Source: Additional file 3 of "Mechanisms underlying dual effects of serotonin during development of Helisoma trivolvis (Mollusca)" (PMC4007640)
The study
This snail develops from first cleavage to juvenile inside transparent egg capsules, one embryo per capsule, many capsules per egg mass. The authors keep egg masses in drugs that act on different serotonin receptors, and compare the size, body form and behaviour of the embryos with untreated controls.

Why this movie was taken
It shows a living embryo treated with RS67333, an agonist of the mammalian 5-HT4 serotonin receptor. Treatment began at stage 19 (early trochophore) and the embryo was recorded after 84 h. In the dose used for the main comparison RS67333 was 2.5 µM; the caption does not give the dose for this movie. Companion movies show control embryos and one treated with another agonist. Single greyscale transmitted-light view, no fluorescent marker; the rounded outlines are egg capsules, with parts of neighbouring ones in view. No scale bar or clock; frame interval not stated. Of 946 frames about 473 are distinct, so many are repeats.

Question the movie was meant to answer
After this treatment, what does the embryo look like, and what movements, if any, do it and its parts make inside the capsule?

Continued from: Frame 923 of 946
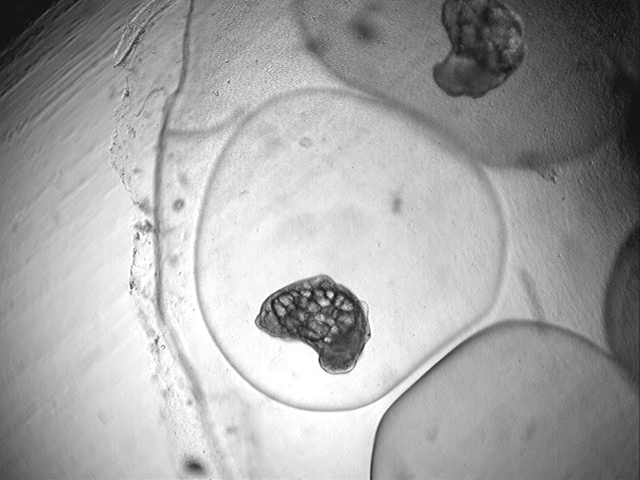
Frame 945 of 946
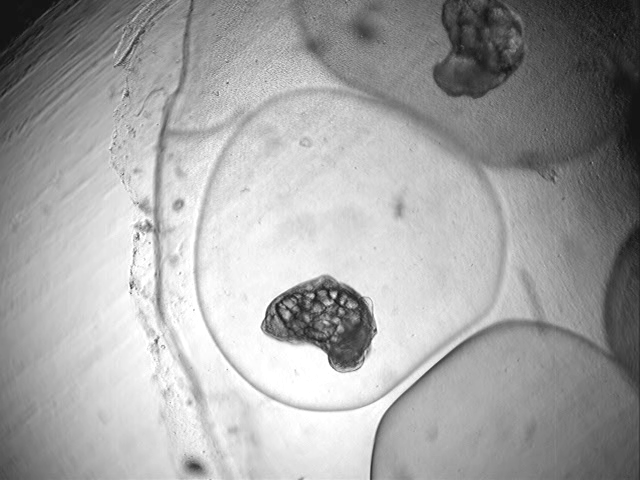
The embryo is still cruising as a stiff body, most likely on steady ciliary thrust, and nothing new happens in this short last interval. It advances only about a twentieth of its length and pivots roughly 5 degrees, about what its earlier pace predicts for so few frames. That turn nearly matches its progress around the capsule, so it adds nothing to the case for independent spin. The blurred particle keeps creeping the other way round, and the neighbour stays still.

The tip, dark lobe, back and thin-walled bulge hold their spacing, with no twitch or pulse. Across the movie, this treated embryo is a compact, notched body packed with clear, probably albumen-filled compartments, without a recognisable shell, eye or tentacle. It swims and turns as a whole, but I saw no separate movement of foot, head or mantle. So ciliary propulsion probably survives this treatment, while muscle activity is absent or too slight to see here; controls must show whether RS67333 caused this.

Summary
The treated *Helisoma* embryo swims as a stiff, bent body in its capsule fluid, most likely driven by surface cilia, which are not resolved. It follows one closed loop, about four fifths of its length across and set off-centre in the capsule, with fluid between it and the wall in every view. It turns one way at a nearly steady rate, finishing a full turn and closing the loop near frame 773, and adds about a fifth of a turn by frame 945. Its forward pace is less steady: it rises by half or more between about frames 271 and 435, then falls back by 551 while still in open fluid.

Specks sweep back along the convex side (frame 151) and leave in a wake. A blurred particle, probably the same one throughout, creeps round the capsule the opposite way, as slow return flow would carry it, so bulk flow probably does not carry the embryo. The body shows nearly the same outline and compartments after one turn (frames 1 and 781, 151 and 945), which supports a rigid body seen from changing angles over muscle bending. One neighbour glides through view; another stays fixed, though a cloud of material drifts past its flank (frames 393-435).

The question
The movie answers most of it. The embryo is compact and notched, its long axis about two fifths of its capsule's diameter, with two blunt lobes, clear, probably albumen-filled compartments and thin-walled bulges. I recognise no shell, eye, tentacle or creeping foot (frames 1, 271, 719). The whole embryo turns and glides continuously (frames 271, 489, 719, 945). I saw no separate movement of its parts, no twitch and no pulse; slow or tiny muscle movements could be missed.

Companion movies help. Untreated stage-26 embryos also have a notch, clear compartments and thin-walled lobes beside the head, so these are not drug effects in themselves. They span about half their capsule, and they change outline more as they creep or rotate. The embryo treated with 5-CT for the same 84 h has a foot, shell and eyes. So this RS67333 embryo looks smaller, less developed and stiffer, and keeps swimming instead of creeping. One embryo per movie cannot prove the cause, and without a frame interval I cannot give a speed.

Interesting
1. The view of the body changes gently and recurs once per turn, yet the opposite face never appears. A rigid body turning about one axis tilted to the line of sight would do this, with no separate roll. Its turn also matches the bending of its own path, as expected from fixed uneven thrust. Fairly sure of the recurrence, less sure of the axis. Test: three-dimensional tracking over many turns, with cilia filmed at high speed.

2. Forward pace changes by half or more while turning rate barely does. Drag from the wall alone does not fit, because pace falls again in open fluid. Separate ciliary fields may drive advance and turn, or the embryo may move partly out of the plane. Sure of the change in the image, unsure of the cause. Test: beads and high-speed imaging over each surface, before and after serotonin. The fixed neighbour, with fluid moving past it, could be compared to see whether it beats cilia but is stuck.

3. The dark leading lobe resembles the head-foot of rotating controls, which also leads and bears thin-walled lobes. The bulges here may be stunted versions of those head lobes, mantle tissue, or swollen epithelium. Sure they are attached, unsure what they are. Test: sections, shell-matrix and muscle staining, changed osmolarity, and 5-HT4 antagonists.

